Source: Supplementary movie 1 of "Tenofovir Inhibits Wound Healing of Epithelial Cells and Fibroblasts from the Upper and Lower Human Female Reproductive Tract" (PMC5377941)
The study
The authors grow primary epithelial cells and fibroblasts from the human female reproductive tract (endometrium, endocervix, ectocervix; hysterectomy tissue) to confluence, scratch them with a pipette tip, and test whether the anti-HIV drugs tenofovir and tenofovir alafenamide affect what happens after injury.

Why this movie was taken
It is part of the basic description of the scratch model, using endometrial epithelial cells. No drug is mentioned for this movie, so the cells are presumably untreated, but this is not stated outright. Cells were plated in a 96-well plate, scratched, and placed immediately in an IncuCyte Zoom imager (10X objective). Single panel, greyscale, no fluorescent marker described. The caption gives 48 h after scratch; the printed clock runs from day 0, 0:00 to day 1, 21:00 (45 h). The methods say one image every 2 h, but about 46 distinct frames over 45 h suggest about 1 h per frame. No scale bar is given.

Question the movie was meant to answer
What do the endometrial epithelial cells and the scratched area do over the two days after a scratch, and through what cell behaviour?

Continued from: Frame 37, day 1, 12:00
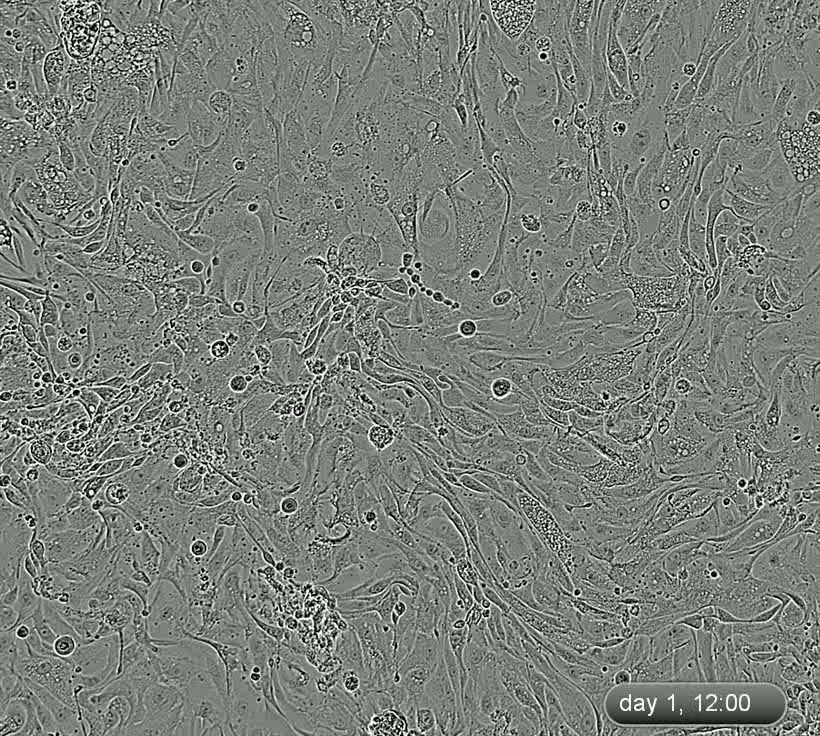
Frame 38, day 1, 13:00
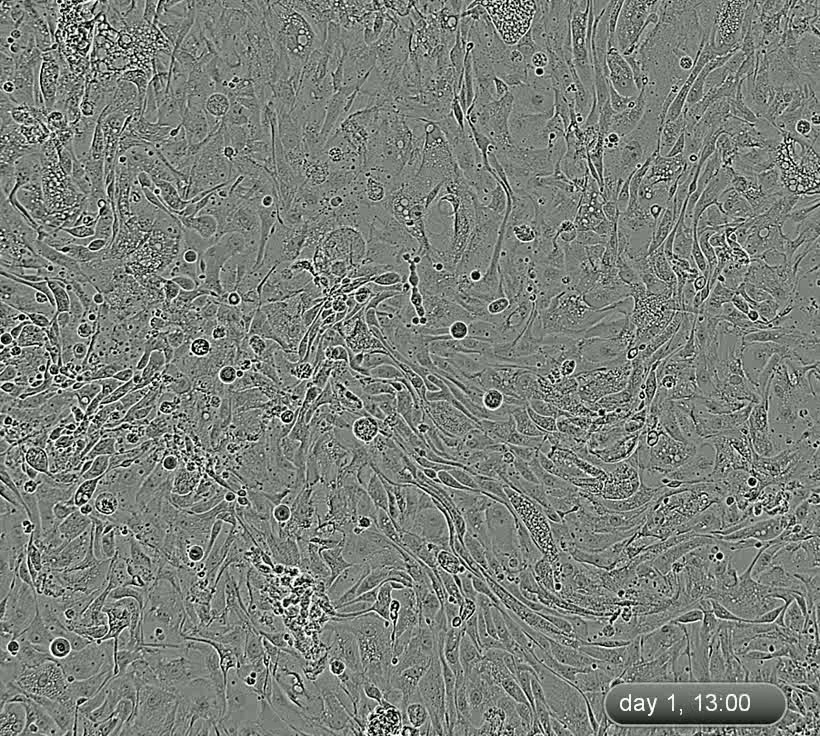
The endometrial epithelial cells still flow along the seam, so the slower pace is holding without the sheet coming to rest. The large round cell at mid-seam again covers roughly two-thirds of its diameter, veering toward the main sheet. The vacuole-filled cell at the older contact resumes clear sideways movement, about a sixth of its length, without pressing obviously deeper. A round cell behind it moves both toward the seam and along it, fitting continued diversion of push from behind.

In the last strip, round cells on both sides drift the same way along the seam, while those in the opposite sheet also retreat slightly from it. Local relaxation is therefore superimposed on shared flow, probably because connected neighbours transmit traction. The strip's cells become looser and more separately outlined.

The beaded string swings again and its beads draw closer together, so the separation I noted was not steady fragmentation; loose attachment remains the safer reading. I see no clear division.

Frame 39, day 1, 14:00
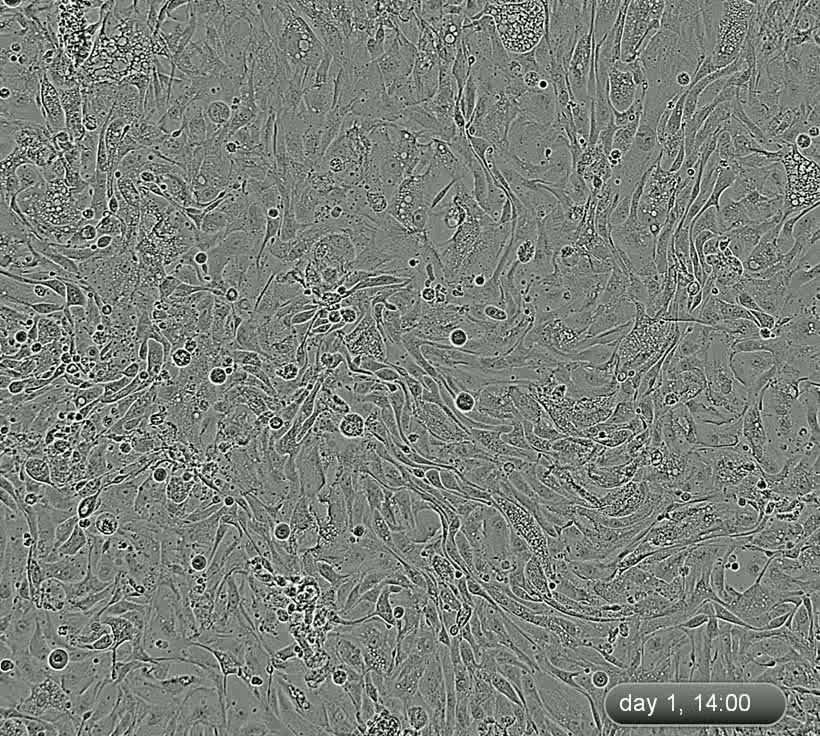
The endometrial epithelial cells keep flowing along the seam, and the flow is unequal between neighbours. The large round cell at mid-seam covers about two-thirds of its diameter, no slower than before, while a smaller round cell just behind the seam slides more than one of its own diameters the same way. The vacuole-filled cell at the older contact shifts only about a tenth of its length or less. Local resistance probably differs, although rounded cells may be loosely held.

Round cells on either side of the last strip still separate, with several moving deeper into the opposite sheet, so relaxation continues there.

The debris clump in the opposite sheet, stationary for several hours, loosens within the hour into more distinct round bodies with clearer spaces between them. Cells moving beneath it may be pulling it apart; clearance by engulfment is possible but not visible. The beaded string gathers into a small cluster, again arguing against steady fragmentation. I see no clear division.

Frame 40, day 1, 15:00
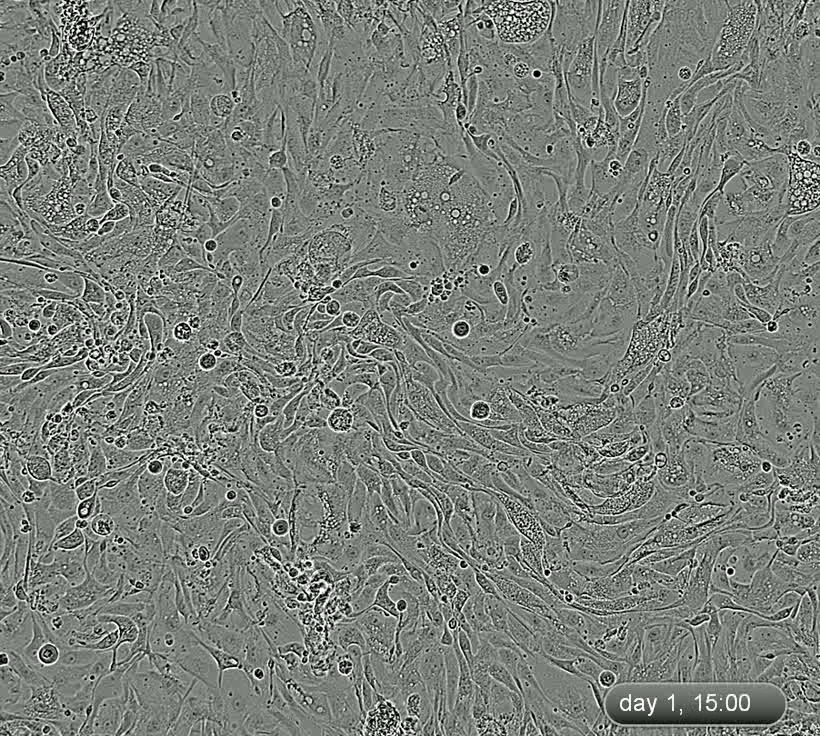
The endometrial epithelial cells still flow, but now as local streams heading different ways. In the main-sheet side of the last strip, a round cell moves about one diameter away from the seam, and an attached hook-shaped cell and a spindle-shaped chain travel about as far. This coherence suggests that loose cells here ride the sheet faithfully, making them better markers than I feared. In the opposite sheet most round cells barely move, though a granular one still retreats by about a third of its diameter, so the main sheet accounts for most of the separation.

At the strip's outer end, cells draw into long, curved bundles again, so relaxation there is reversible. The large mid-seam cell still covers about half its diameter toward the last flank, while another round cell behind the seam slides the opposite way and closer to the seam.

Deeper in the main sheet, vacuole-filled cells spread within the hour into a broad, flat patch whose boundaries blur; cell fusion can't be inferred. I see no clear division.

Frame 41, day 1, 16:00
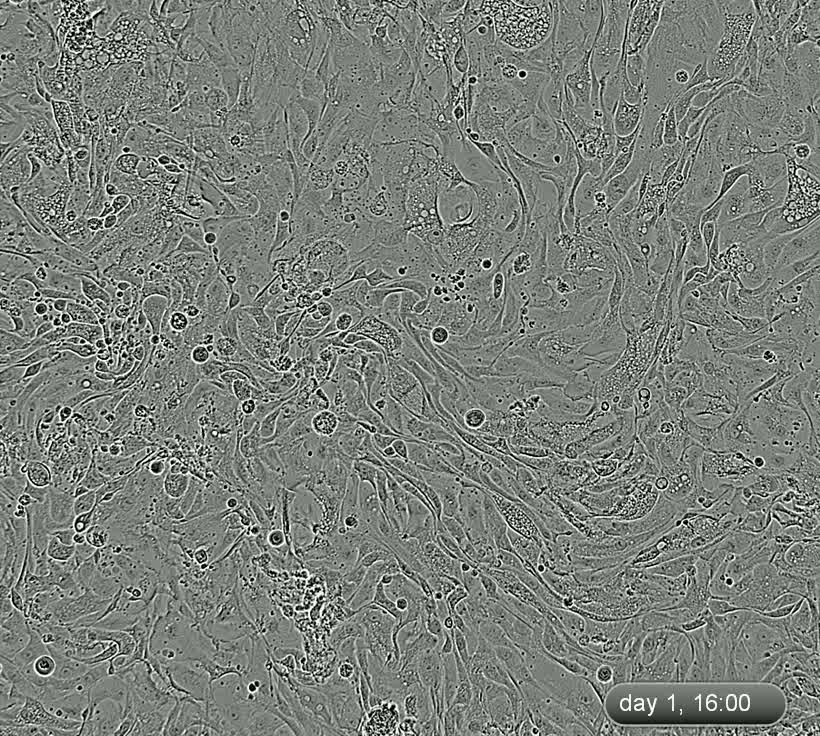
The endometrial epithelial cells keep pulling apart around the last strip, and both sheets take part. Several round cells of the opposite sheet, and a compact cell attached to a granular neighbour, move together about a third to two-thirds of a cell diameter away from the strip, while a round cell beside the debris line stays put. The tissue between them looks broader and flatter, so it is probably being stretched by cells crawling deeper in the sheet. On the other side, round cells still move away from the seam by about half a diameter.

The large mid-seam cell covers about half its diameter, so flow there has not faded. Behind the older contact, a large vacuole-filled cell stretches toward the seam, showing that followers still advance.

The broad vacuolated patch breaks up within the hour around a new curved, clear area, so its spreading was transient; a vacuole or a local retraction could explain this. The debris clump looks compact again, which argues against progressive clearance. I see no clear division.

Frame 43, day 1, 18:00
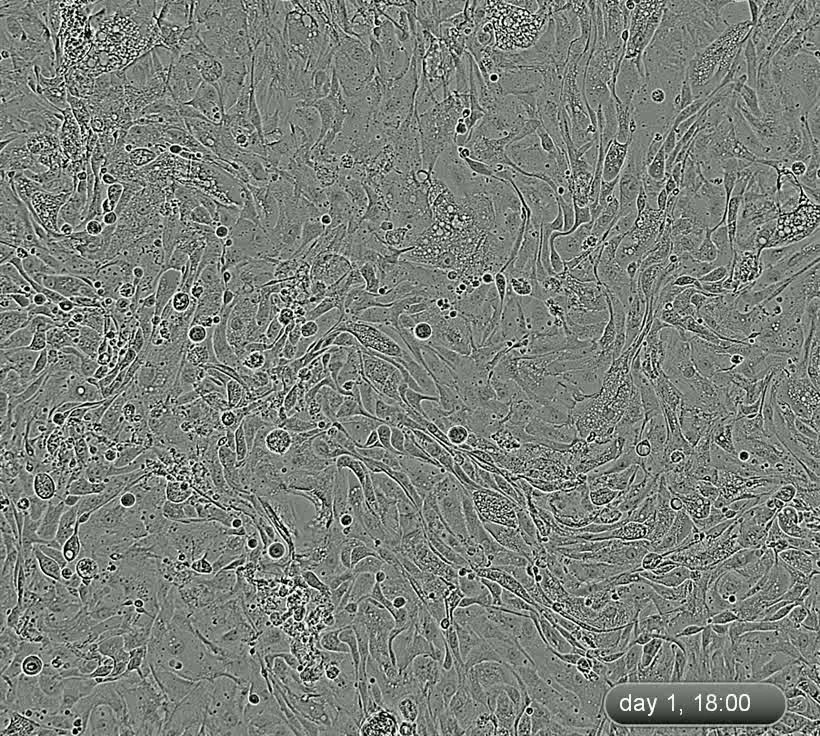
The endometrial epithelial cells still flow along the seam, and locally faster: the large round mid-seam cell covers about one diameter each hour toward the last flank, now angling slightly toward the opposite sheet. The wider sheet does not share this burst, because rows deep on either side have almost stopped converging on the seam. Followers are therefore probably arresting while the seam itself keeps shearing. At the older contact, the vacuole-filled cell slides the same way but becomes shorter and broader, reversing its earlier narrowing. Squeezing has probably eased around it.

Around the last strip, both sheets keep pulling apart. Main-sheet round cells retreat by about one diameter, while one in the opposite sheet moves two or three and a compact cell travels alongside its granular neighbour. The tissue behind them is mostly broad and flat, but beside the debris line a ragged clear patch opens in the last hour, either a small gap under tension or one very flat cell.

The curved clear area in the vacuolated patch rounds into a ring within the first hour, then disappears, leaving a compact vacuole-filled cell. This fits a collapsing vacuole or a quickly resealed gap. I see no clear division.

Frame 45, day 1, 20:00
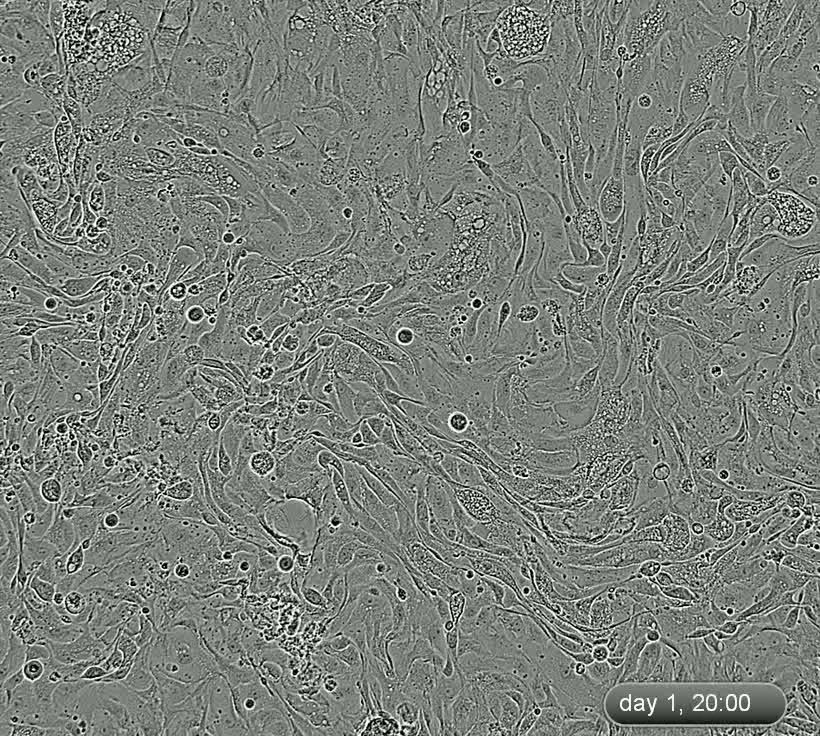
The endometrial epithelial cells keep flowing, but the sheet may now be giving way locally. Beside the debris line, between mid-seam and the opposite sheet, the ragged clear patch rounds over two hours into a smooth area with thick dark margins, without growing larger. Its neighbours have probably pulled back under tension, perhaps opening a small hole. Faint detail inside means a thin lamella or one very flat cell is also possible; equally smooth areas appear over flat cells elsewhere in the sheet.

Around the last strip, one opposite-sheet round cell moves about one and a half more diameters away, and some main-sheet round cells also retreat, so stretching continues. The large mid-seam cell covers only about half a diameter each hour, half its recent pace. The vacuole-filled cell at the older contact slides sideways only slowly.

Deeper in the main sheet, several vacuole-filled cells draw in and become more compact, one losing its branched fringe; contraction or reduced adhesion could explain this. I see no clear division.

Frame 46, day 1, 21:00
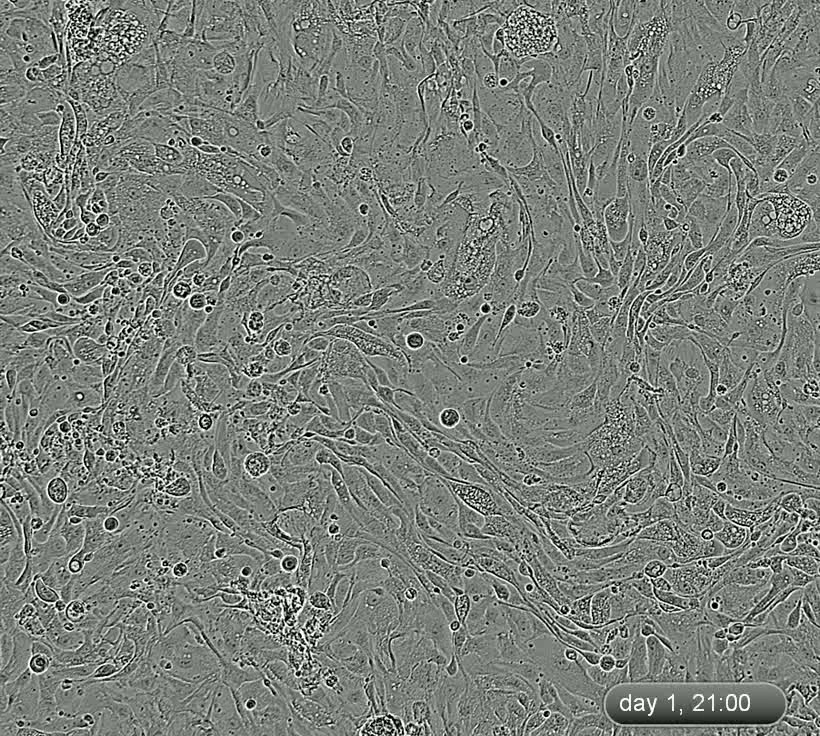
The endometrial epithelial cells appear to be resealing the clear patch beside the debris line. Within the hour it shrinks and flattens, its thick margin thins, and fine strands now cross it, so neighbours or a thin lamella are probably spreading over it. Local failure was therefore brief here, though a very flat cell remains an alternative to a true hole. Nearer the main sheet, a bundle of arched cells pulls apart into a similar ragged, clear patch, so traction still strains the joined tissue.

Around the last strip, some main-sheet round cells still retreat, but most in the opposite sheet barely move. The large mid-seam cell again slides about half a diameter toward this flank, while another round cell behind the seam hardly moves. Rows deep on the two sides no longer converge, so inward advance has essentially ended and what remains is shear along the seam and local stretch.

Over 45 hours, connected sheets closed most of the wound by about 24 hours and the last flank by about 28, then kept flowing, ever more slowly. I saw no clear division, so crawling and spreading account for the closure, though hourly frames could miss some divisions.

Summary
Endometrial epithelial cells resurface the uterus after menstruation, and here scratching frees one side of each margin cell. Both margins then advance as connected sheets. By 6 h they have moved one to two cell lengths, and followers move nearly as far as leaders, so the rows behind probably crawl as well as being pulled through junctions. The sheets meet along one flank by 18 h and across most of the wound by about 24 h. The last visible gap goes by about 28 h.

Closure does not stop motion, but it slows it. Followers keep pressing in, the older contact bows into the opposite sheet, and seam cells slide sideways, probably because resistance diverts push or traction. The two sheets' approach is fastest near 16 h, falls to about two-thirds of that at 24 h, and is almost nil after about 40 h, while sideways flow along the seam persists. From about 34 h the crowded last flank loosens and its two sides draw apart. A clear patch near the debris opens at about 42 h, rounds up by 44 h and partly reseals by 45 h. The sheet is joined and slowing, but not at rest, when the movie ends.

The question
The movie largely answers it. It shows clearly that the cells close the scratched area by collective migration and spreading from both margins: the bare area shrinks steadily from about three-quarters of the field at 0 h to a few percent or less by 24 h. Single-cell scattering contributes little, since lone cells and carried round cells bridge nothing. I saw no clear division, but hourly frames and many round cells mean some could be missed. In a later study of endometrial epithelial cultures scratched in a similar way, a progestin slowed closure without changing proliferation, and its authors concluded that closure in the first 24 h is not driven by cell division (PMC8636475). This movie cannot separate lamellipodial crawling from actomyosin cable tension, confirm epithelial identity, or prove that junctions and barrier recover. It is one field with no drug comparison, although the study's other movie of untreated endometrial cells closes on a similar schedule, with long cells along the seam at 24 h.

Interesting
First, inward advance and sideways flow separate after closure: the sheets stop converging, yet the large mid-seam cell slides roughly fourteen of its diameters between 25 and 45 h, at a third or so of its initial pace by the end. I am confident of the motion, but not of its cause; retained front-rear polarity or incomplete contact inhibition are candidates. Tracking labelled nuclei, traction microscopy, and Rac or myosin inhibition could separate them.

Second, the polygonal sheet at 0 h becomes long, aligned cells, especially along the seam. This could be stretching, partial epithelial-mesenchymal transition, or fibroblasts among the epithelium. The shape change is clear, its meaning uncertain. Staining over time for cytokeratin, E-cadherin and vimentin, or mixing labelled fibroblasts in, would test it.

Third, vacuole-filled cells gain and lose large clear compartments within an hour or two while travelling with the sheet. Fluid secretion, macropinocytosis or stress are possible; I am only moderately sure, because focus may contribute. Dextran uptake, lysosomal and lipid dyes, and confocal stacks would distinguish these.

